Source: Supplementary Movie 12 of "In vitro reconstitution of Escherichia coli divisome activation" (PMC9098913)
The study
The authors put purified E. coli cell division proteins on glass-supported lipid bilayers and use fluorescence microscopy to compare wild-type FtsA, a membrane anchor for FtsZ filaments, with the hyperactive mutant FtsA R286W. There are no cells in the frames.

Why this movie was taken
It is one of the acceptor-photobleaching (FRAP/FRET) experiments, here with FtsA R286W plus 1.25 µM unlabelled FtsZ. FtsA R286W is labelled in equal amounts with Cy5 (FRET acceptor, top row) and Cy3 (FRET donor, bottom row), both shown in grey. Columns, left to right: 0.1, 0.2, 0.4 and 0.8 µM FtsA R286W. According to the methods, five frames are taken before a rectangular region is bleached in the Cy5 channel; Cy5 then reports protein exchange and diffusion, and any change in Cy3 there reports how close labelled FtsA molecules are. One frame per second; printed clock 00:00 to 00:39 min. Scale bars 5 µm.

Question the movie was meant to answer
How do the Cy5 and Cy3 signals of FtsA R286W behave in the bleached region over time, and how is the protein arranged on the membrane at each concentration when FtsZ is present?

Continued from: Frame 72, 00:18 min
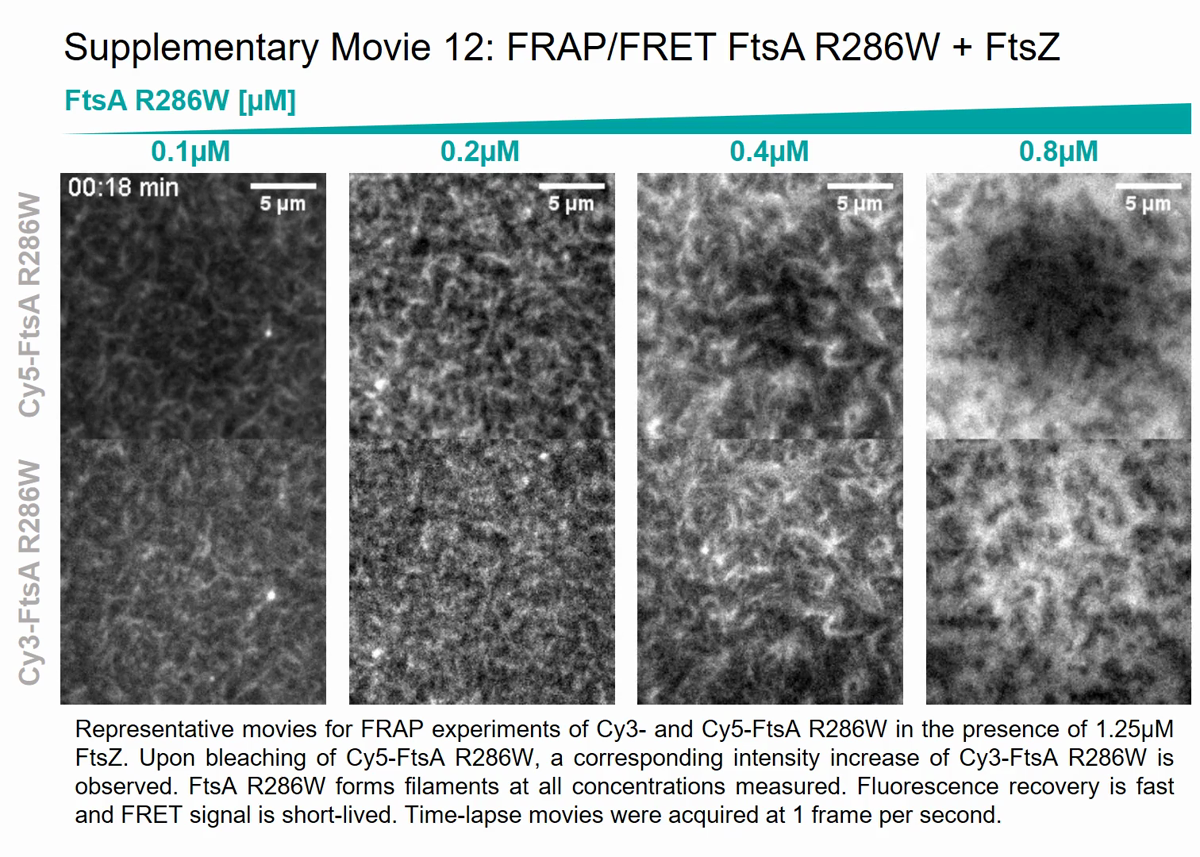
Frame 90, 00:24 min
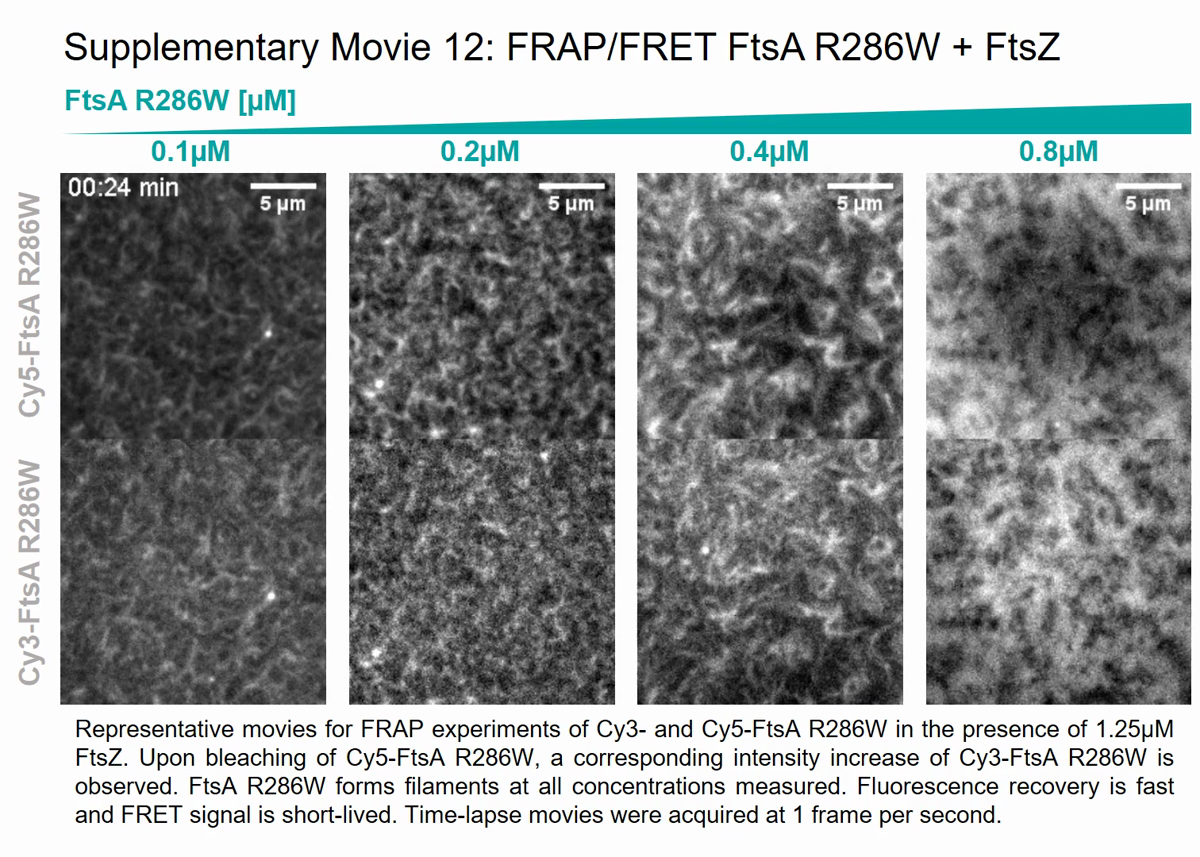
FtsA R286W at 0.8 µM is still restoring intact acceptors nineteen seconds after the bleach, while the other layers approach steady state. The Cy5 deficit at 0.8 µM grows shallower in small steps. Gaps and strands now show through its centre, much like those in Cy3, so returning anchors are filling a network that persisted throughout; the network's Cy5 contrast is a little over half restored. Cy3 remains raised there, though less distinctly, as expected while some donors still lack intact acceptors.

At 0.4 µM, Cy5 follows the bundles across the patch, which is about nine-tenths recovered, so many remaining dark areas are gaps between bundles overlying a slight residual deficit. Cy3 has flattened further. A sharply bent bundle and a nearby small loop with a clear centre both keep their places. A straight strand running off that loop brightens until about 00:20 and then dims. Treadmilling FtsZ filaments could produce this slow remodelling, but unlabelled FtsZ leaves that unproven.

The 0.1 µM layer gained visibly over these six seconds and its filaments are now close to their former strength. The 0.2 µM layer shows no further recovery.

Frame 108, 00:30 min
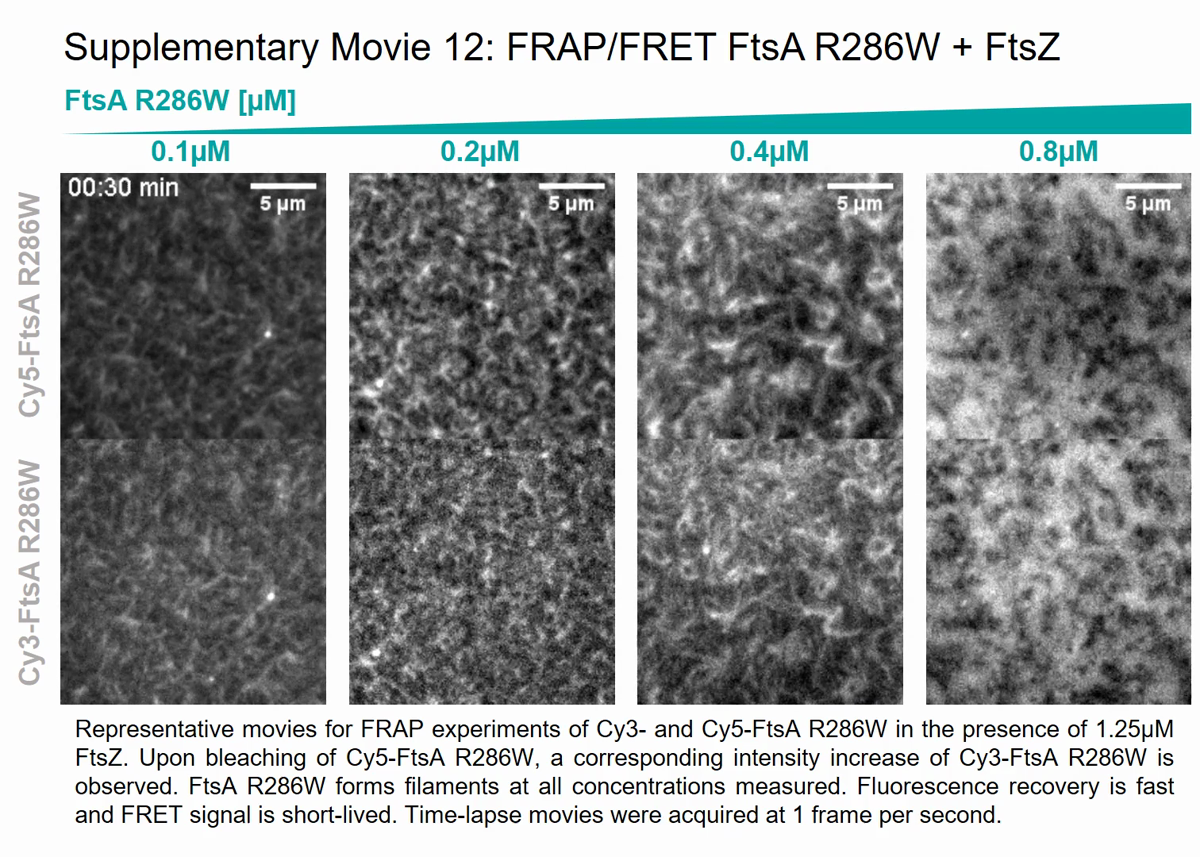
FtsA R286W at 0.8 µM is still the one layer short of full recovery, twenty-five seconds after the bleach. The Cy5 deficit there is now a shallow, borderless dimming, and individual gaps and strands stand out across it with about 70% of their full contrast, so real openings in the anchor layer account for more of the darkness. Cy3 still looks raised over the same region but grades into its surroundings, consistent with a remaining shortage of intact acceptors. The slow gains across the whole area fit a tail of exchange with solution, with some lateral mixing.

The gaps themselves are reshaping gradually, some changing outline over the six seconds, so this dense layer is slowly rearranging rather than frozen. Probably the underlying FtsZ filaments shift or turn over, but they are unlabelled.

At 0.4 µM, the sharply bent bundle and several small loops persist in both channels while finer strands between them change. The 0.1 µM layer makes only a last small gain and the 0.2 µM layer shows none.

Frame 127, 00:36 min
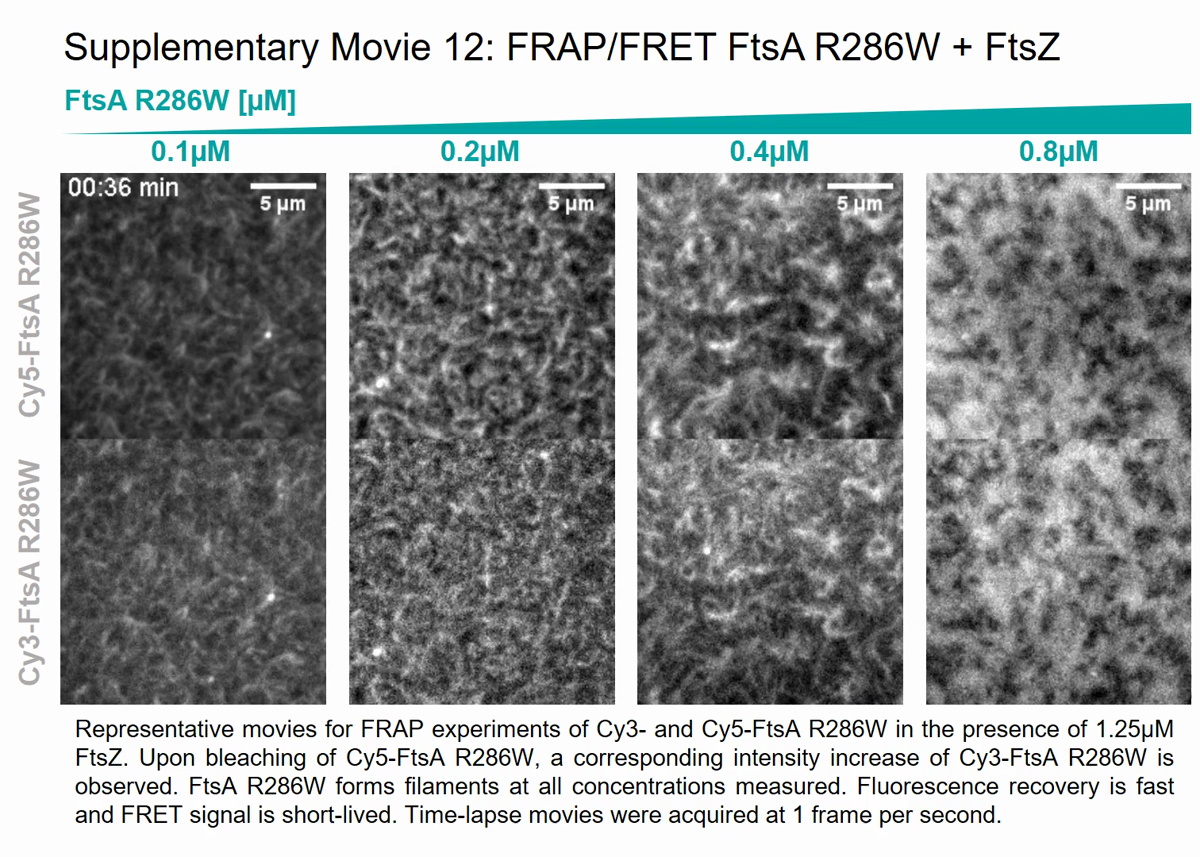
The FtsA R286W layers at 0.1, 0.2 and 0.4 µM are now close to steady state, thirty-one seconds after the bleach, and the main activity left there is slow rearrangement of the scaffold. At 0.8 µM the last Cy5 dimming has faded further but is not gone: the network has regained about three-quarters of its contrast, and the dark spots are increasingly gaps shared with Cy3. Cy3 is still brighter than before the bleach over the same area, so some donors there probably still lack intact acceptors.

At 0.4 µM, the sharply bent bundle keeps both its core and its thick lateral arm in both channels. A nearby loop, roughly 2 µm across its outer edge, persists with a clear centre. That is somewhat larger than the treadmilling FtsZ rings about 1 µm across reported on other bilayers (PMC5979038), so curved FtsZ may shape it, though FtsZ is unlabelled here. Finer strands between these structures shift.

At 0.1 and 0.2 µM, filaments rearrange without much net recovery; at 0.2 µM the pattern is largely rewritten over ten to fifteen seconds, whereas its anchors were half replaced in about two. Anchor exchange therefore outpaces remodelling of both fine filaments and larger bundles.

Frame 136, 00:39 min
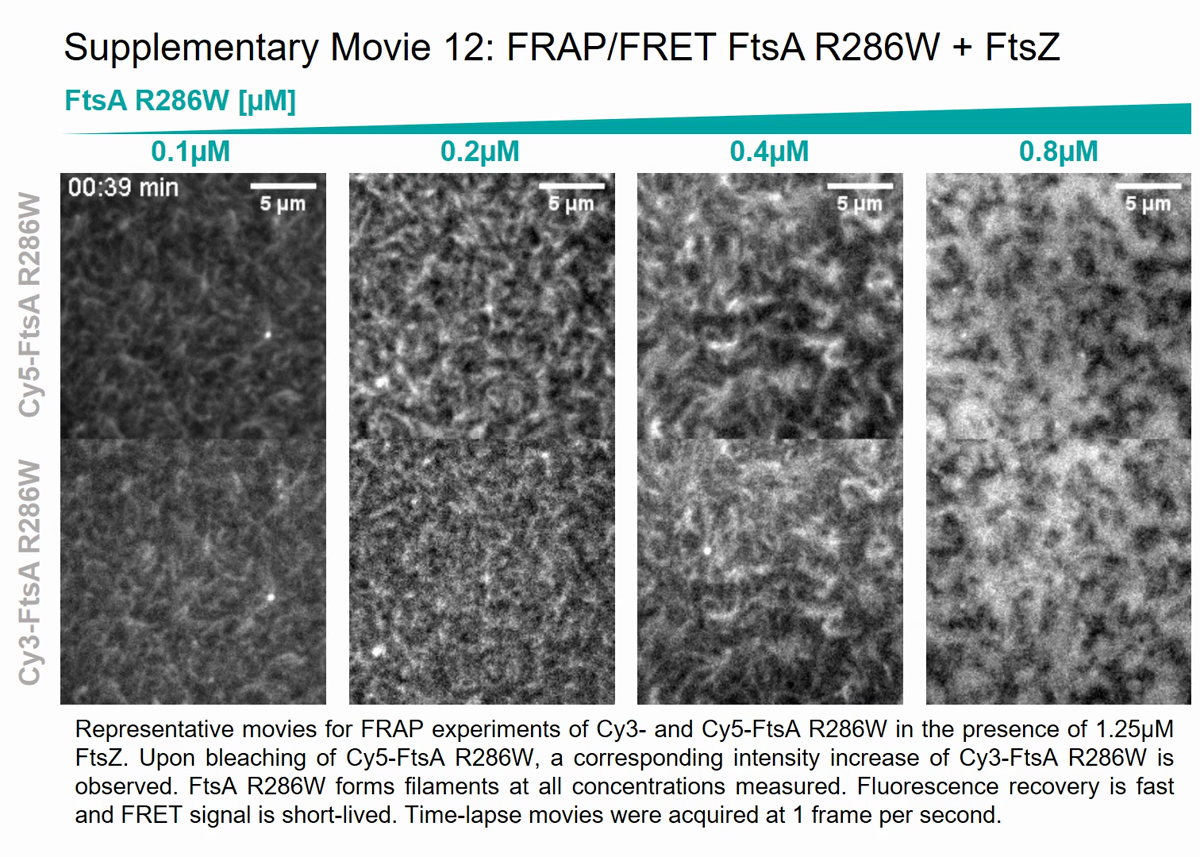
FtsA R286W is close to steady state at 0.1, 0.2 and 0.4 µM thirty-four seconds after the bleach, and these last three seconds bring mainly slow rearrangement of its scaffold. At 0.4 µM, the bent bundle, a short bright arc and the nearby loop keep their places in Cy5 while finer strands shift. At 0.2 µM, curved segments stay grouped in a rough swirl, though noisy Cy3 cannot confirm it. Gaps at 0.8 µM mostly persist, with slight changes in outline.

No obvious bleached patch remains in Cy5 up to 0.4 µM, so little of the anchor there appears immobile. At 0.8 µM a broad, shallow Cy5 deficit is still present and still filling, with a matching remnant of the Cy3 gain. The movie ends before showing whether any of that anchor is immobile. The Cy3 gain faded probably because intact acceptors mixed back among donors, not because FtsA molecules separated. The movie therefore supports closely packed but rapidly exchanging anchors on longer-lived, presumably FtsZ-based filaments. Renewal is fastest at 0.2 µM, slower at 0.1 and 0.4 µM, and slowest at 0.8 µM. Whether wild-type FtsA exchanges more slowly needs its own movie.

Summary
FtsA R286W anchors FtsZ filaments to the bilayer, and its Cy5/Cy3 labels report anchor turnover and molecular proximity; FtsZ itself is unlabelled. From 00:00 to 00:04, the anchor traced thin filaments at 0.1 and 0.2 µM, curved bundles at 0.4 µM and a dense network at 0.8 µM, whose gaps still hold most of the average signal. At 00:05, bleaching removed Cy5 signal and raised Cy3 in the matching patch at every concentration, showing that donors had been losing energy to acceptors within a few nanometres.

Intact Cy5 anchors then returned onto persisting structures. After allowing for display rescaling, recovery was half complete in about 2 s at 0.2 µM and 5-7 s at 0.1 and 0.4 µM. It looked nearly complete by about 00:10–00:13 at 0.2 µM and 00:24 at 0.1 and 0.4 µM. At 0.8 µM the overall level was half back in about 8 s but the network pattern took about 16 s, and a shallow deficit remained at 00:39. Cy3 fell as Cy5 returned, probably because intact acceptors rejoined donors. Meanwhile the 0.2 µM filament pattern changed over ten seconds or so and the 0.4 and 0.8 µM patterns largely persisted, so the scaffold, presumably FtsZ-based, outlasted many of its anchors.

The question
The movie answers most of this clearly, with approximate timings. Cy5 disappears and Cy3 rises together at 00:05; 00:07–00:13 show rapid Cy5 return and fading Cy3 gain, especially at 0.2 µM. Frames 00:13–00:39 show slower recovery at 0.1 and 0.4 and, most of all, 0.8 µM. With FtsZ, FtsA R286W forms filaments or bundles up to 0.4 µM; the authors' caption reports filaments at all concentrations, but at 0.8 µM single filaments are hard to distinguish here (00:00, 00:39). In the matching wild-type movie, recovery is clearly slower at 0.1 and 0.2 µM; display scaling prevents ranking at higher concentrations. Changing display contrast, and black clipping at 0.1 µM, prevent reading FRET efficiency or small immobile fractions. Nor can FRET here separate self-association from packing along FtsZ, although the authors report that FRET increases when FtsN peptide and FtsZ are added to FtsA R286W.

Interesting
First, recovery at 0.8 µM is slow, yet it does not run inward from the edge: centre and border recover almost together while the boundary blurs by only 1-2 µm. Exchange with solution, or a very fast membrane pool, therefore probably dominates over slow lateral diffusion. The network pattern lags the overall level, as if anchors bound in the network exchange more slowly than loose ones, though nonlinear display could contribute. Varying the bleach area would help, since diffusion-limited recovery depends on spot size, as would single-molecule dwell times.

Second, renewal is not simply slower at higher concentration: 0.1 µM lags 0.2 µM. Filament density or differences between preparations could be responsible; repeats at raw intensity would tell. At 0.4 µM a loop about 2 µm across and a bent bundle keep their places to the end while finer strands change. Curved, treadmilling FtsZ could shape the loop; labelled FtsZ and a GTPase-deficient mutant would test it.

Third, the bleached patch has one softer side at 00:05, strongest at 0.4 and 0.8 µM. The wild-type patches at these concentrations have sharper edges, which favours mobile anchors mixing during a scanned bleach. However, the slowly recovering wild-type 0.2 µM patch also has a soft side, so uneven laser exposure remains possible. Reversing the scan direction, or bleaching an immobile dye layer, would distinguish them.

